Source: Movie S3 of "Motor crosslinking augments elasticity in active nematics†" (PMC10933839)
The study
A cell-free system. The authors crowd short (about 2 µm) actin filaments onto an oil–water interface to form a two-dimensional nematic, add synthetic myosin motor clusters that can bind and slide filaments, and ask how motor properties and ATP concentration relate to the structure and flow of the layer.

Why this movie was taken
It is the ATP series for octameric clusters, which carry eight Chara myosin XI heads; other movies show clusters with fewer heads. Six panels, left to right: 50, 100, 250, 500, 750 and 1000 µM ATP, labelled A, B, C, D, E and a second D (F in the legend). All were filmed on the same day from the same protein stocks. Grey is TMR-labelled actin by spinning-disk confocal; because of polarization, filaments oriented vertically look brighter than horizontal ones. The paper does not identify the compact bright spots. One frame every 2 s, clock 0 to 98 s; scale bar 10 µm.

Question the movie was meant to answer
With eight-headed motors, how, if at all, do the movement and alignment pattern of the actin layer differ between ATP concentrations?

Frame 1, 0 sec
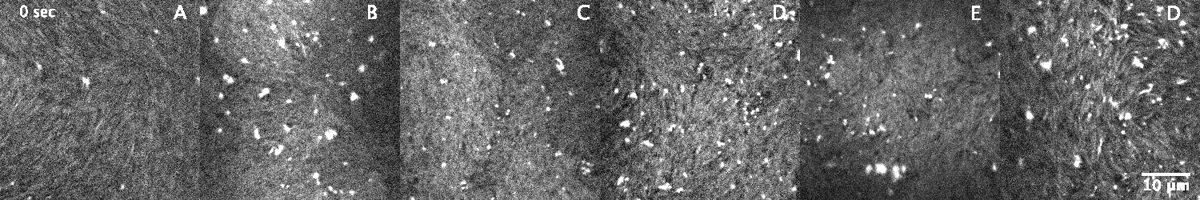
Short actin filaments, crowded against an oil–water interface, lie side by side as a two-dimensional nematic: they share a local axis but need not point the same way. Each myosin cluster can bridge neighbouring filaments with its eight heads, and where those filaments are antiparallel, walking toward both barbed ends slides them apart. In other actin nematics such sliding bends the alignment and creates pairs of half-integer defects that keep the layer flowing. ATP sets both the stepping rate and how long a head stays bound, because ATP binding releases it from actin. At 50 µM, heads should linger and act partly as crosslinkers; at 1000 µM they should cycle faster but hold more briefly. The series asks how that trade-off shapes flow and order.

At clock 0 all six layers are already filament-covered. Alignment is clearest at the two extremes: at 50 µM fine striations sweep through curves across tens of micrometres, and at 1000 µM near-vertical striations turn toward horizontal on one side of the field. At 100, 250 and 750 µM, broad bright and dim regions probably reflect different filament orientations, although uneven density or illumination could contribute. The 500 µM layer looks more finely mottled. Every layer except the 50 µM one carries many compact spots, possibly actin aggregates. One frame cannot reveal sliding or flow, so any ATP dependence remains open.

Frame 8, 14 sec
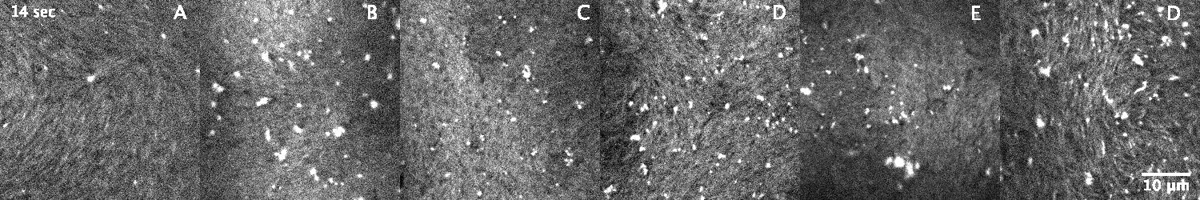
The motor clusters are now visibly driving flow, and its pace differs between layers. Using the bright spots as passengers, the 50 µM layer creeps 1–3 µm in 14 s while its striations still sweep in smooth curves, consistent with lingering heads resisting sliding. At 100 µM the sheet stretches sideways: most spots travel 2–4 µm and some on the right up to 6 µm. The 250, 500 and 750 µM layers are so far alike, with typical spots covering 4–5 µm; the fastest covers nearly 10 µm at 250 µM and about 8 µm in the other two. At 250 µM the right side sweeps toward the left, so material is converging. Neighbouring spots move together, so they are being carried by a continuous sheet rather than diffusing.

At 500 µM, filaments reorient from near-vertical to oblique as a narrow dark cleft lengthens; it could be horizontal filaments or a thin patch. The 1000 µM layer is nearly still, with most spots moving less than 1 µm and a few near one corner 2–4 µm. Speed therefore does not simply rise with ATP so far; brief binding may transmit less force at high ATP, but one field per condition cannot show that.

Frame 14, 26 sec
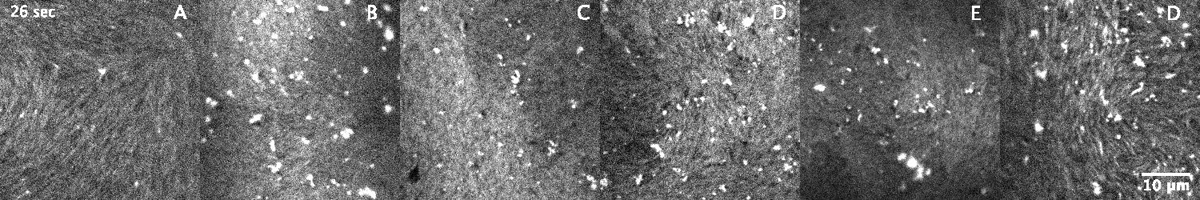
The 500 µM layer has become the most vigorous flow. On its right, spots stream downward and slightly sideways by 10–12 µm in 12 s, while those on the left travel only 4–7 µm and more nearly sideways. The sheet is therefore shearing and turning clockwise as it moves; sliding stresses are probably adding up into a coherent jet, though solvent drift could contribute.

At 50 µM, two spots travel about 2.5–3 µm past sharply curving striations while others lower in the layer move less than 1 µm, so lingering heads do not set one fixed pace for the whole sheet. At 250 µM the right side closes on the left by 2–5 µm, while left-hand material slides along the meeting line rather than into it, and a dark patch, perhaps a filament-free hole, is carried inward by nearly 3 µm. The upper half of the 100 µM layer sinks by 4–6 µm as the sheet keeps stretching sideways, while the 750 µM layer drifts mostly one way, typically by 4–6 µm.

The 1000 µM layer barely moves, typically under 1 µm, and keeps its near-vertical central alignment. Slow flow at the highest ATP persists, but speeds elsewhere fluctuate too much to rank from one interval.

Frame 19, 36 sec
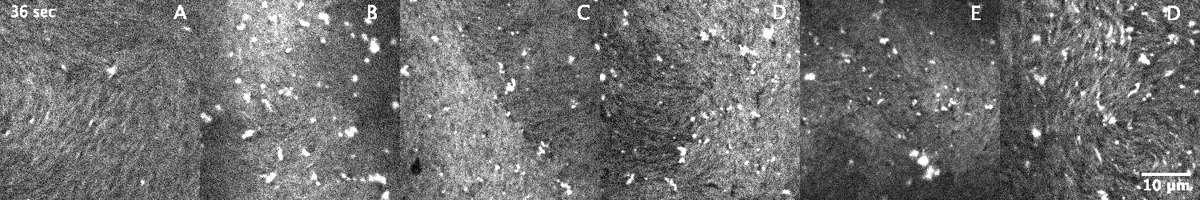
The 500 µM layer is still the fastest and is visibly shearing. Spots on its left move mainly sideways at about 0.6 µm/s while those farther right stream downward at up to 1.1 µm/s, a difference that turns the field clockwise by roughly 12° in 10 s and stretches it obliquely. Sliding is therefore deforming the sheet, not just carrying it. The advancing dim region on the left contains near-horizontal striations, favouring reorientation over thinning there.

At 250 µM, the bright–dim boundary sharpens into a diagonal line as material on its right advances 2–5 µm and bright material below it slides downward by 3–5 µm. Filament orientation probably now changes abruptly there, like a kink wall, though a density step remains possible. Most of the 750 µM layer still drifts the same way by 3–6 µm, but its left edge lags and turns upward, so the sheet has begun to stretch sideways.

The 100 µM layer moves faster, typically by about 4 µm, and its upper-right spots have turned inward and downward after spreading outward at the start. The 50 µM layer glides 2–3 µm with smooth striations, and the 1000 µM layer moves about 1 µm.

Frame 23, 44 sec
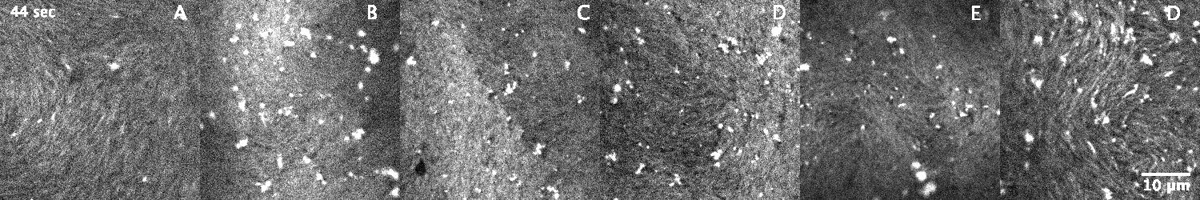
The 500 µM layer's flow has turned: spots at the front of the sideways stream now move at about 0.9 µm/s and those behind at 0.5–0.6 µm/s, while filaments farther right travel diagonally and lose some of their downward speed. A spot cluster at the front covers about 7 µm and closes on a smaller neighbour until they touch, so the sheet lengthens behind the front and locally shortens ahead of it. The dim region of near-horizontal filaments advances about 6 µm with it, suggesting that the moving sheet carries and probably rotates the alignment pattern.

At 250 µM, convergence has weakened. The hole and its neighbours move only about 1 µm toward the diagonal boundary, lower-right spots still approach by up to 3 µm, but upper-right spots begin to drift away by 1–2 µm. The boundary stays sharp all the same, so it does not depend on strong compression at every moment.

The 750 µM layer spreads more strongly, its right side advancing 3–5 µm while its left edge moves under 2 µm, and oblique striations become clearer near its centre. The 100 µM layer sinks by 2–5 µm through its upper and middle parts; 50 µM slows to about 1 µm, and 1000 µM moves less still. The slow extremes and fast middle persist, still from one field each.

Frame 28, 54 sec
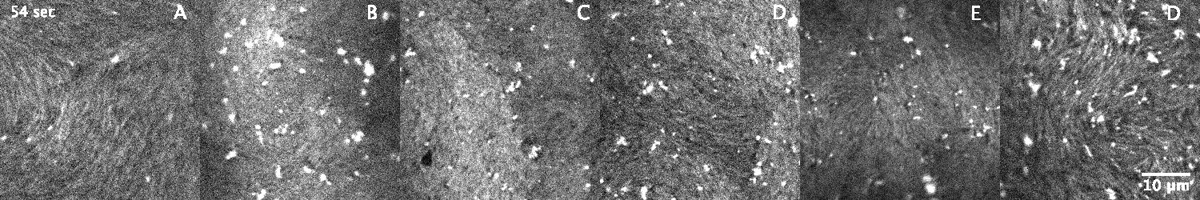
The 500 µM layer's flow has become mostly sideways, running roughly along its near-horizontal filaments, as expected if motors slide antiparallel neighbours apart along their shared axis. The edge of the horizontal domain advances about 8–9 µm in 10 s at nearly constant speed. Spots at its rear cover 6–7 µm, so the domain lengthens, while spots ahead near the upper right move only 4–5 µm, so the near-vertical layer in front is being compressed. On the lower left, spots already veer upward by 4–5 µm.

At 250 µM the two sides no longer converge: spots on the boundary and to its right move away by 1–2.5 µm and the hole follows at a similar pace, while the boundary steepens. At 100 µM, upper spots keep moving down and toward the left by up to 6 µm. The right side of the 750 µM layer advances 5–7 µm and starts to curve downward while its left edge lags, and its filaments now fan out from the centre.

The 50 µM layer moves only 1–3 µm, but its smooth curve tightens into a sharper bend, so slow flow still reshapes alignment. The 1000 µM layer moves about 1 µm, yet its central filaments, nearly vertical at 26 s, now lean by some 20°: alignment there turns with almost no transport.

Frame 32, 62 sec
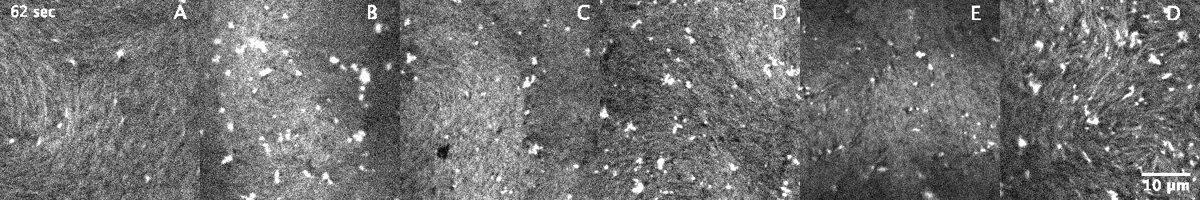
The 500 µM layer's sideways stream is now fanning out and taking its alignment with it. Its leading spots travel about 7 µm diagonally downward, the trailing cluster covers 5–6 µm almost sideways, and spots on the lower left climb 6–7 µm. The front of the near-horizontal domain leaves the field, and behind it filaments become more oblique. The coherent horizontal flow was therefore transient: shear probably rotates the filaments, redirecting later sliding, although oblique material may also be carried in.

At 250 µM, the hole and the spots on the upper boundary advance together by about 3 µm, while a cluster low on the boundary stays almost fixed and spots beyond it move back by 2 µm. Compression is now confined to this lower part, against a nearly vertical boundary. The 750 µM layer changes from spreading to turning: right-hand spots descend 3–5 µm as left-hand ones rise 2–4 µm, a clockwise rotation.

At 100 µM, upper-left spots move up to 4 µm outward while most others shift 1–2 µm. The 50 µM layer moves 0.5–2 µm as its bend wraps around a dark seam; filament direction turns by half a turn around the seam's tip, the signature of a +1/2 defect, with a −1/2 defect about 15 µm away. At 1000 µM spots move about 1 µm while the central filaments lean further.

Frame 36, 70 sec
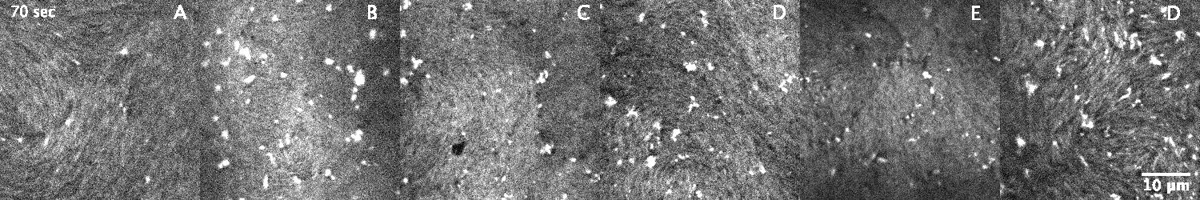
The 500 µM layer is splitting its flow: lower-left spots now travel about 7 µm, mostly upward, while upper-right spots still move 4–6 µm sideways and downward. The cluster that had been carried almost sideways now climbs too, covering about 5 µm. Arched striations appear near the bottom as material rises there. Bent filaments can push a nematic toward the crown of such an arch, so the bend may be driving this turn, but no defect core is clear.

At 250 µM, the lower boundary has begun to yield. The cluster that had stayed almost fixed moves about 2.5 µm with it, while the hole advances just over 3 µm, so the layer is now mostly translating with only mild compression. The 750 µM layer keeps turning clockwise, by about 9° in 8 s: upper central spots descend 4–6 µm as left-hand ones rise 2–5 µm, while the layer contracts slightly.

The 50 µM bend persists around its seam while gliding 1–2 µm. At 100 µM, the upper-left cluster drifts and loosens; 1000 µM shifts only about 1 µm.

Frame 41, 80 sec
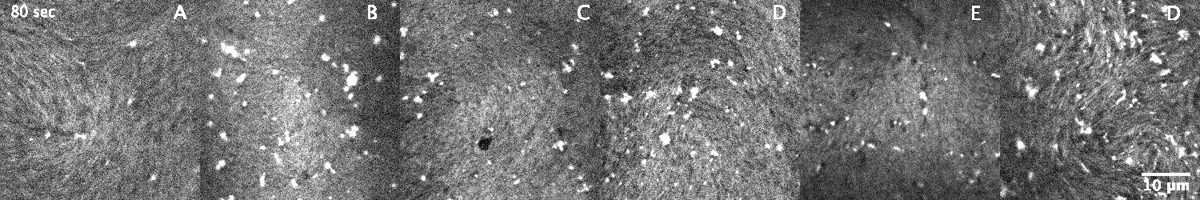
The 50 µM layer now holds the most telling motion: spots beside the tight bend race 6–7 µm along a narrow dark seam of probably horizontal filaments, while spots elsewhere in that layer shift only 1–2.5 µm. Filaments wrap by half a turn around the seam's tip, so this is a comet-like +1/2 defect; such defects are self-propelled in active nematics because active flow passes through their core (PMC9929493). It advances cap first, and a spot ahead is drawn in until it merges with the one at the tip. Low ATP therefore does not rule out fast local flow.

At 500 µM, the turn is complete: spots climb about 6–9 µm obliquely upward, and the arch broadens as brighter, steeper filaments rise beneath it. Motion toward its crown supports bend-driven flow.

At 250 µM, the hole accelerates and covers about 6 µm; the upper boundary keeps pace, but its lower cluster moves only 3 µm. The sharp alignment contrast softens, suggesting the kink is relaxing. At 750 µM the clockwise turn reaches about 13° in 10 s, and because upper material descends while lower-left material rises, the layer also contracts. The 100 and 1000 µM layers mostly move only 1–2 µm.

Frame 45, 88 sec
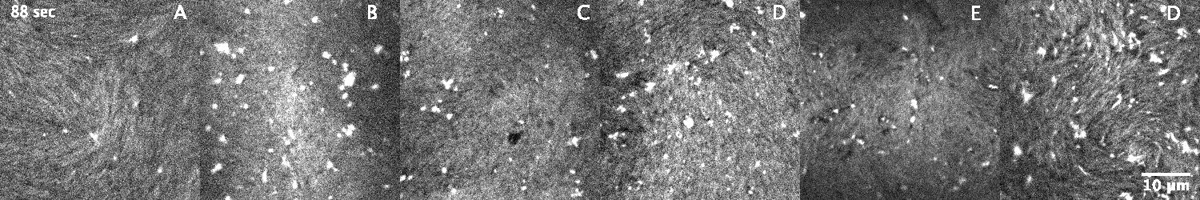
The 500 µM layer is shearing and stretching beneath its arch. A row of clusters that lay nearly level tilts by about 20° in 8 s, because its right end climbs about 9 µm obliquely while its left end travels 5–6 µm. That leading cluster also pulls away from a large spot below, their gap growing from roughly 11 to 15 µm. Stretching along these steep filaments fits antiparallel sliding, while the uneven flow probably rotates the alignment.

At 250 µM, the hole and the spots closest to it move just over 6 µm, about twice as far as the cluster ahead and much of the material behind, so the sheet lengthens behind the hole and shortens ahead of it. Upper-right spots also travel 5–6 µm, so the faster flow is a stream through the middle of the layer.

At 50 µM, the seam spots slow to 3–4 µm, still about twice their surroundings, and the seam becomes harder to distinguish against steepening filaments ahead. The fast run was thus a burst. At 750 µM, upper spots shift up to 4 µm sideways while central ones drift 2–3 µm the opposite way and left-hand ones rise, so the layer is still turning clockwise. The 100 and 1000 µM layers remain nearly still.

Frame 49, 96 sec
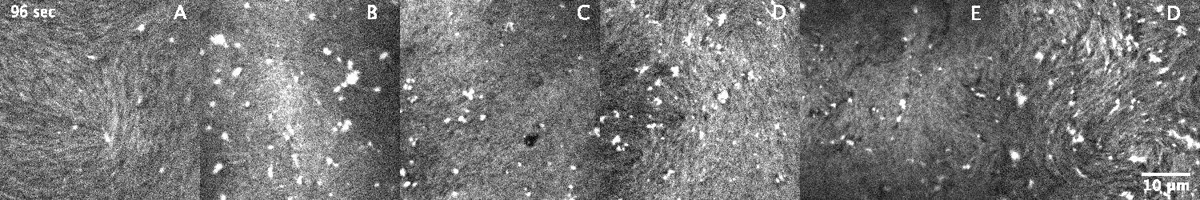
The 500 µM layer now turns faster while it keeps deforming. Clusters beneath the arch climb 6–9 µm, and the lines joining them swing anticlockwise by about 15–25° in 8 s, with some spacings growing by 1–2 µm. Vorticity has roughly doubled since the last interval while the strain is about the same, so rotation dominates without the patch being solid; dim, more horizontal filaments follow in from its left.

At 250 µM, the hole slows to about 3.5 µm, but the stream has shifted rather than stopped: clusters behind it speed up to 5–7 µm and close on it, upper-right spots cover about 7 µm, and overall this is that layer's fastest interval. The 50 µM bend tip still advances about 3 µm, while spots just ahead move nearer 1 µm, so its comet-like motion persists at lower speed. At 750 µM, central spots drift 3–4 µm toward the slower left side. The 100 and 1000 µM layers shift only 1–2 µm, yet the central 1000 µM filaments now lean about 40° from where they stood at 26 s, beside nested arcs.

Over the movie, flow was strongest at 500 µM, where it also quickened, and weakest at 1000 µM, where filaments turned without much transport. That suggests a non-monotonic ATP dependence, but single fields with unsteady flows cannot establish it.

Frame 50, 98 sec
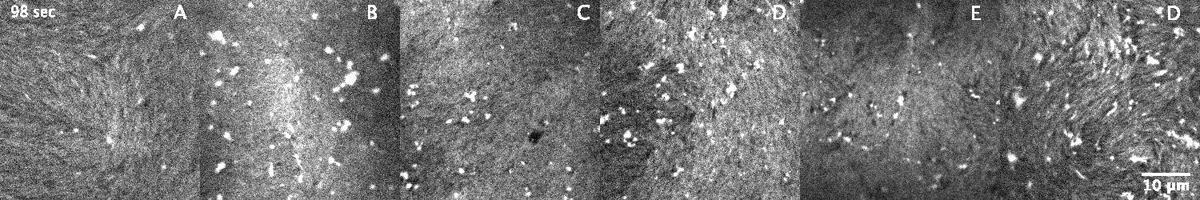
The 500 µM layer is still flowing at full pace as the movie ends. Motors carry its clusters about 1.5–2.5 µm in 2 s, now more sideways than upward. The clusters in the lower left move nearly twice as far sideways as those above them, so this part of the sheet is shearing and is not simply turning as a solid patch. The edge of the dim domain, probably near-horizontal filaments, advances about 2 µm alongside neighbouring spots. That matching pace suggests flow is carrying this alignment in, though some local rotation could also contribute.

At 250 µM, the hole drifts roughly 1 µm and keeps the size and shape it has had since it fully entered the field, about 2 by 3 µm, so the uneven flow around it has neither closed nor drawn it out. The other layers shift about 1 µm or less, and the 50 µM bend and the curved 1000 µM filaments persist. Two seconds is too short to compare those slower layers, so the tentative non-monotonic ATP pattern stands unchanged.

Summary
Short, crowded actin filaments form a two-dimensional nematic. Eight-headed myosin clusters can bridge neighbours, and where these are antiparallel, walking should slide them apart. ATP releases heads, so the same clusters can act as motors and temporary crosslinkers.

All six layers start filament-covered, and within 14 s spots carried with the actin show coherent, uneven flow. At first 250, 500 and 750 µM move alike; the 500 µM layer then quickens from about 0.3 to 0.9 µm/s. Its stream shears by 26–36 s, runs mainly sideways by 54 s, then turns upward under an arch by 80 s, and alignment changes with it. At 250 µM, convergent flow (0–36 s) builds a sharp alignment boundary that outlasts the convergence, softens by 80 s, and gives way to faster flow. The 750 µM layer drifts, spreads, then turns clockwise by roughly 50° after 44 s.

At 50 µM, smooth curves tighten into a bend with a brief fast run near 70–80 s. The 100 µM layer slows late. The 1000 µM layer moves least, but its alignment is not static: central filaments lean by about 40° between 26 and 96 s, beside nested arcs.

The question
Partly. Flow differs between layers and does not simply rise with ATP: typical speeds are about 0.2 µm/s at 50 and 100 µM, 0.3 at 250, 0.6 at 500, 0.35 at 750 and 0.1 at 1000 µM. The 36, 62, 80 and 98 s frames show this best; the first 14 s alone would not single out 500 µM. Alignment varies over long distances at 50 µM but is more tightly curved at 1000 µM. In the same study's movie of four-headed clusters, the pattern also persists for seconds at 6 and 100 µM but is largely replaced within about 6 s at 16 and 40 µM, so a peak at intermediate ATP is not unique to this field, and it lies at lower ATP with fewer heads. This fits a trade-off in which low ATP favours crosslinking and slow stepping, while high ATP shortens binding and weakens force transmission. However, there is one unsteady field per ATP level, spot abundance differs, and neither binding nor force was measured.

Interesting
1. At 1000 µM, filaments lean by about 40° and form tight arcs by 80–98 s, although both spots and filament texture move only about 0.1 µm/s. Motors may turn filaments locally without building long-range flow, or fewer bound motors may soften the layer against bending. The turning is fairly clear; its cause is not. Adding a passive crosslinker at fixed ATP and measuring bend size and speed in many fields would test this.

2. At 50 µM, spots beside the bend travel 6–7 µm between 70 and 80 s, then slow. Filament direction makes a half turn around the tip, so a +1/2 defect is well supported, and it advances cap first, with a −1/2 defect in the same field. Such defects are self-propelled in active nematics (PMC9929493). Why it bursts is unknown; it may release stored bending. Velocity maps around many such defects would show whether bursts follow tightening of the bend.

3. At 250 µM, a dark hole persists from its entry at 14 s to 98 s and keeps a size of about 2 by 3 µm although nearby material is stretched and compressed. It may be a filament-free gap that crowding fails to close, but its constant shape fits an actin-excluding object at least as well. Labelling the interface and motors would separate the two.

